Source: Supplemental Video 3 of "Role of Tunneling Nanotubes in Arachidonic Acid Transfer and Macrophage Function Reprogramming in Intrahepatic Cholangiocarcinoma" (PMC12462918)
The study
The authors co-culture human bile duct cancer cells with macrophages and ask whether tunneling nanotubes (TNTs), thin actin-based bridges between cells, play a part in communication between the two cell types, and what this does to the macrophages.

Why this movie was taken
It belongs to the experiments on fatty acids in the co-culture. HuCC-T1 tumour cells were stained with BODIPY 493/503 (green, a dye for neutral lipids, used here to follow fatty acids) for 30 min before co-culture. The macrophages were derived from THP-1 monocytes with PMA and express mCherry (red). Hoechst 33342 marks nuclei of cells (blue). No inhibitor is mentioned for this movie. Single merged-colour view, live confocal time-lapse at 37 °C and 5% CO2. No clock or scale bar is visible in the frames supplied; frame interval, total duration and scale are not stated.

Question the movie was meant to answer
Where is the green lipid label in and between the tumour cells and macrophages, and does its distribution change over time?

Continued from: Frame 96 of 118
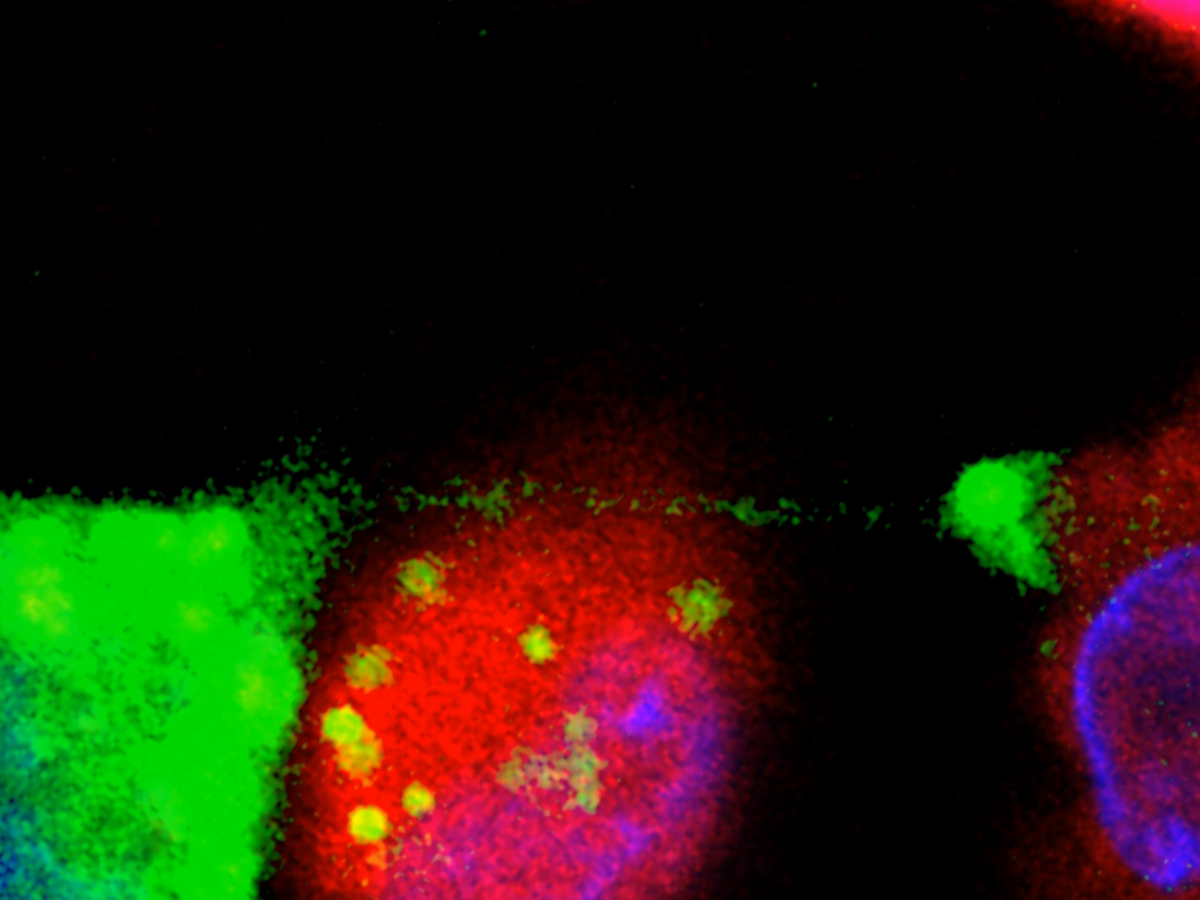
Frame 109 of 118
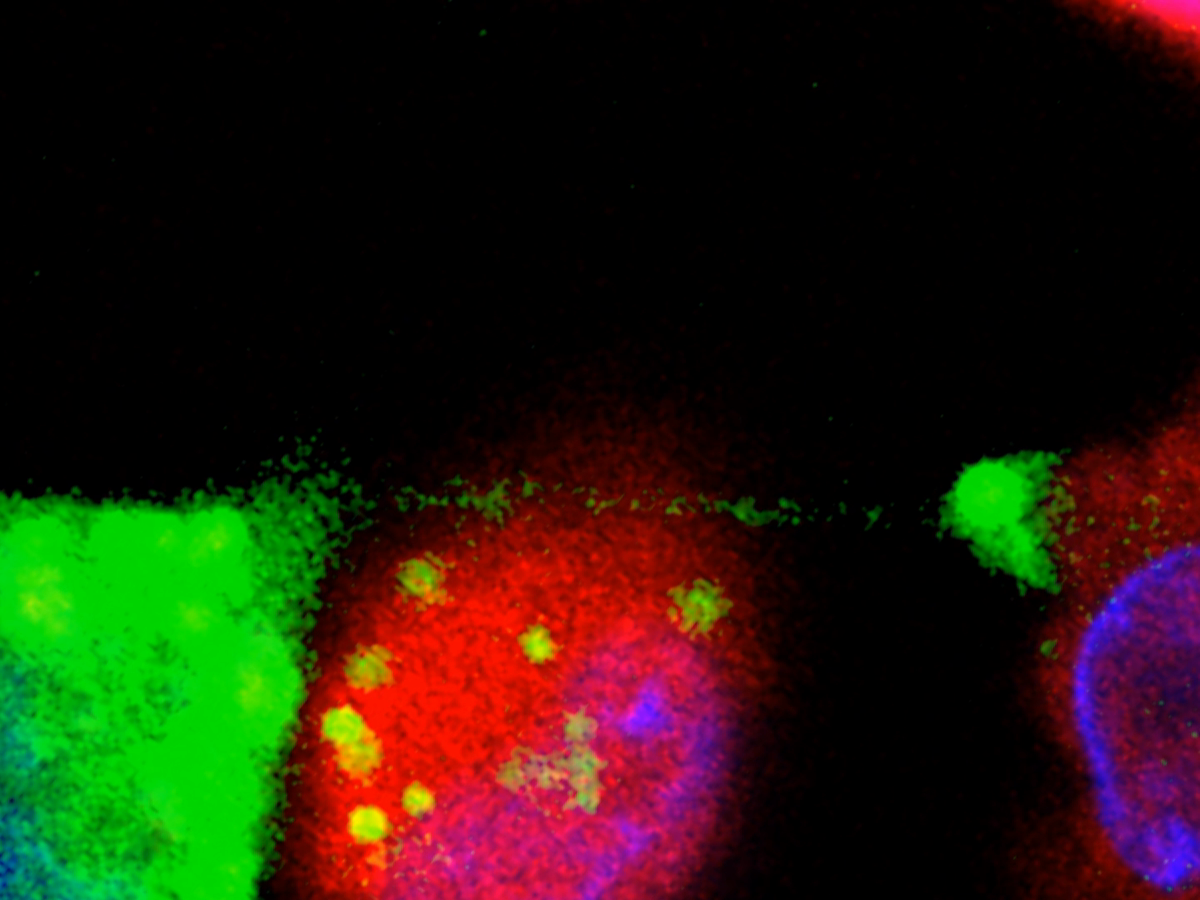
The cells show no new activity in this interval: the near macrophage's lipid bodies, the tumour cell's thinned wedge, the broken strand and the rounded body all repeat down to the fine speckle. This is the eighth time point held on screen, so it cannot show whether the large body and its lobe remain attached or whether the faint speck at the second macrophage persists. My docking reading still rests on contact in only two separate time points, so it is tentative.

The held image does show that the near macrophage's dim, ragged cluster overlaps the Hoechst-marked nucleus at its inner edge, unlike the compact bodies in the cytoplasm. It is probably a group of small droplets or endosomes above, below or in a fold of the nucleus, slightly out of focus. Lipid droplets inside nuclei are known from other cells, but this single view cannot establish that here. Neither position reveals where the lipid came from.

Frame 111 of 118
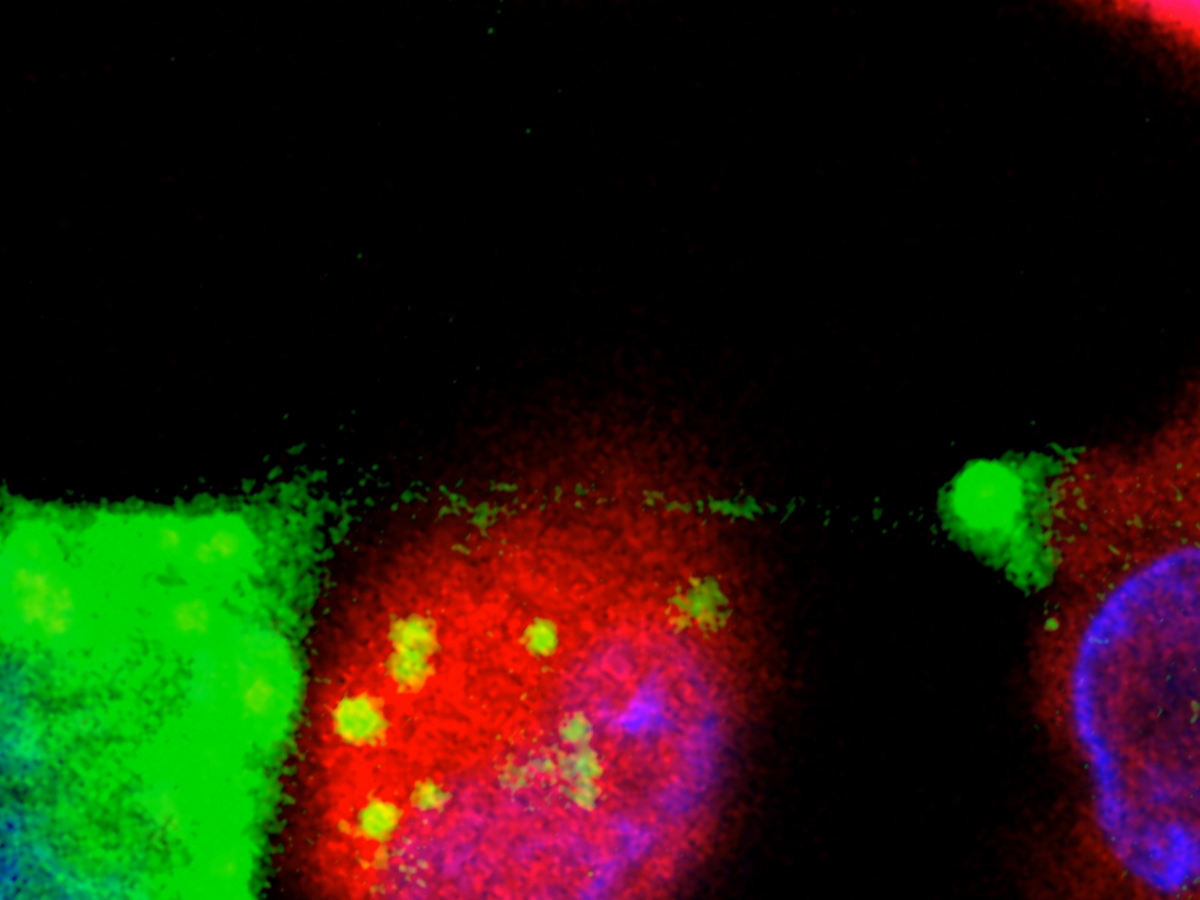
The near macrophage gathers two lipid bodies deeper in its cytoplasm in this ninth distinct time point. The one nearest the frayed corner moves over one body width inward, its neighbour about one width away from the tumour-facing edge, and they now touch. The nucleus holds still, so motor-driven traffic is plausible, but these bodies were already inside and their inward steps do not trace uptake.

The large round body and its lobe are replaced by one slightly wider, rounder body. Droplet or endosome fusion would fit, but a similar wide single body at frame 36 was followed by a narrower one with a separate streak, so overlap or a change of focus is more likely and my docking reading is not settled.

The speck at the second macrophage's edge persists, brighter, more compact and nearer the rounded body, making it probably a real particle, though whether it is inside the cell is unclear. The tumour cell's corner fringe dims further. The strand's patch over the near macrophage weakens and lies slightly nearer the tumour cell, while the gap patch stays dense at that macrophage's far edge and the stretch beyond it toward the rounded body grows sparser. No packet is seen moving toward the second macrophage.

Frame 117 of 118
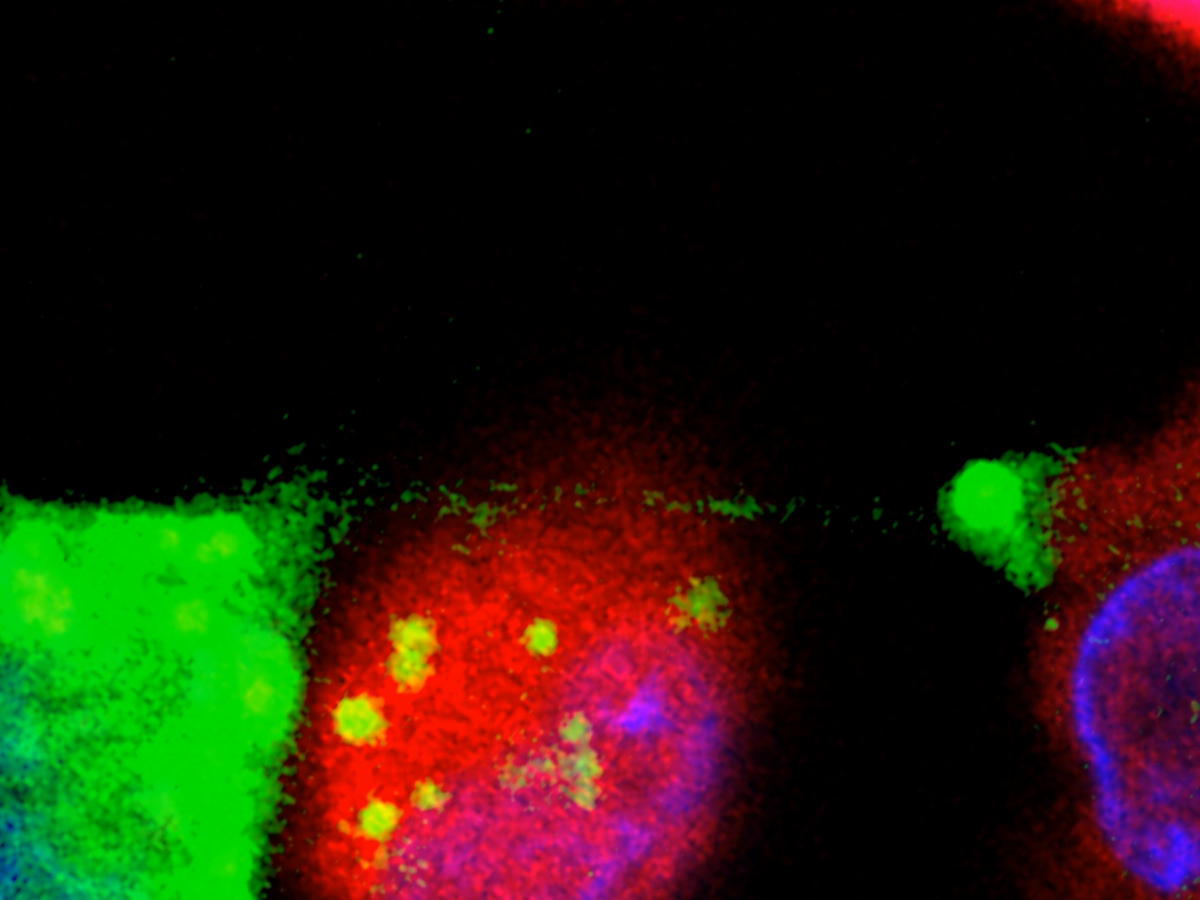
The cells show no new activity in this interval: the near macrophage's lipid bodies, the strand, the rounded body and the speck beside it all repeat down to the fine speckle. This is the ninth time point held on screen, so it cannot settle whether the large body and its lobe fused. The neighbouring pair still has a waist between its halves, so those two are probably touching or overlapping rather than merged.

Across the nine moments, BODIPY fills the tumour cell, marks a faint strand and the rounded body at the second macrophage, and sits in discrete bodies in the near macrophage from the outset. Those bodies shuffle back and forth, probably as droplets or endosomes, without a gain in labelled lipid. The tumour cell changes in one direction: its margin, its corner fringe and the bodies just inside it draw back. The strand's gap patch also ends about one large-body width nearer the tumour cell than at frame 1, which fits retrograde movement or a strand being pulled in, if it is the same patch. The strand's persistent course fits a TNT, but a retraction fibre remains possible without an actin label, and a retreating tumour cell could leave one. No packet was followed into either macrophage, so any transfer probably occurred before filming, at another depth, or by another route.

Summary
HuCC-T1 cells carry BODIPY-labelled lipid, and macrophages can take up lipid as released dye or lipid, vesicles, debris or, possibly, through TNTs. With no clock, frames are the only timing. Held images reduce the movie to nine time points, starting at frames 1, 6, 21, 36, 51, 66, 81, 96 and 111.

The near macrophage holds BODIPY-positive bodies from frame 1 and shuffles them back and forth around a nearly still nucleus, probably as droplets or endosomes. Longer steps by single bodies (frames 66, 96) suggest motor-driven runs. Two bodies gather inward at frame 111.

The tumour cell extends and loses a fine line at its frayed corner (frames 36–51) while its main margin slowly retreats. By frame 117 the margin has drawn back about half the width of a large lipid body, bodies just inside it have moved the same way, and the corner fringe has lost most of its label. Fading alone would not shift those inner bodies. A faint strand keeps its course past the near macrophage to a rounded body that stays at the second macrophage's edge.

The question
Partly answered. BODIPY label fills most of the tumour cell, where the display is saturated and hides individual droplets. It also sits in discrete bodies in the near macrophage and marks a faint strand ending at the rounded body beside the second macrophage (frames 1, 21, 65, 95, 117). Its distribution does change: macrophage bodies rearrange, and the strand's patches vary and end nearer the tumour cell. However, label shows no net gain in either macrophage; in the near one it ends about a tenth lower, probably through fading or focus. A speck at the second macrophage's edge (frames 96–117) may lie outside it.

The authors describe this movie as lipid transfer through TNTs. The strand fits a TNT, and droplets do travel in TNTs of endothelial cells (PMC4476149), but a retraction fibre is also possible without actin label. No packet was followed into a macrophage, so TNT-mediated fatty acid transfer is neither demonstrated nor excluded. Free dye could also label the macrophage's own droplets: in the companion Supplemental Video 1, a macrophage holds many droplet-like bodies without the tumour-cell dye DiO, although those need not be lipid. Another organelle dye, MitoTracker, passes between cells without the organelle it stains (PMC13030966).

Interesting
First, the strand's gap patch lies about half a large-body width nearer the tumour cell at frame 51 than at frame 21, and about one width nearer at frame 117 than at frame 1. The patch over the macrophage holds its place until frame 81, then shifts the same way. With the tumour margin retreating, this could mean retrograde flow or a strand being pulled back. Confidence is high for the retreat and low for patch movement, because patches break up and may not be the same ones. Fast z-stacks with membrane and actin labels would test it.

Second, the strand probably bypasses the near macrophage and ends in a rounded body with almost no mCherry. The strand's gap stretch swings sideways and back as the body does, which suggests that they are joined. The body could be a tumour-cell process tip or attached fragment. Confidence is moderate for the bypass and low for identity. Membrane-tagged tumour cells, 3D imaging and electron microscopy of the same site would help.

Third, the large macrophage body abuts a lobe (frames 81–96), then appears single and rounder (frame 111). Fusion is possible, but it also looked wide and single at frame 36, before a narrower body and separate streak at frame 51, so overlap or focus is more likely. Perilipin-2 and LAMP1 markers, with volumetric imaging, could distinguish these.

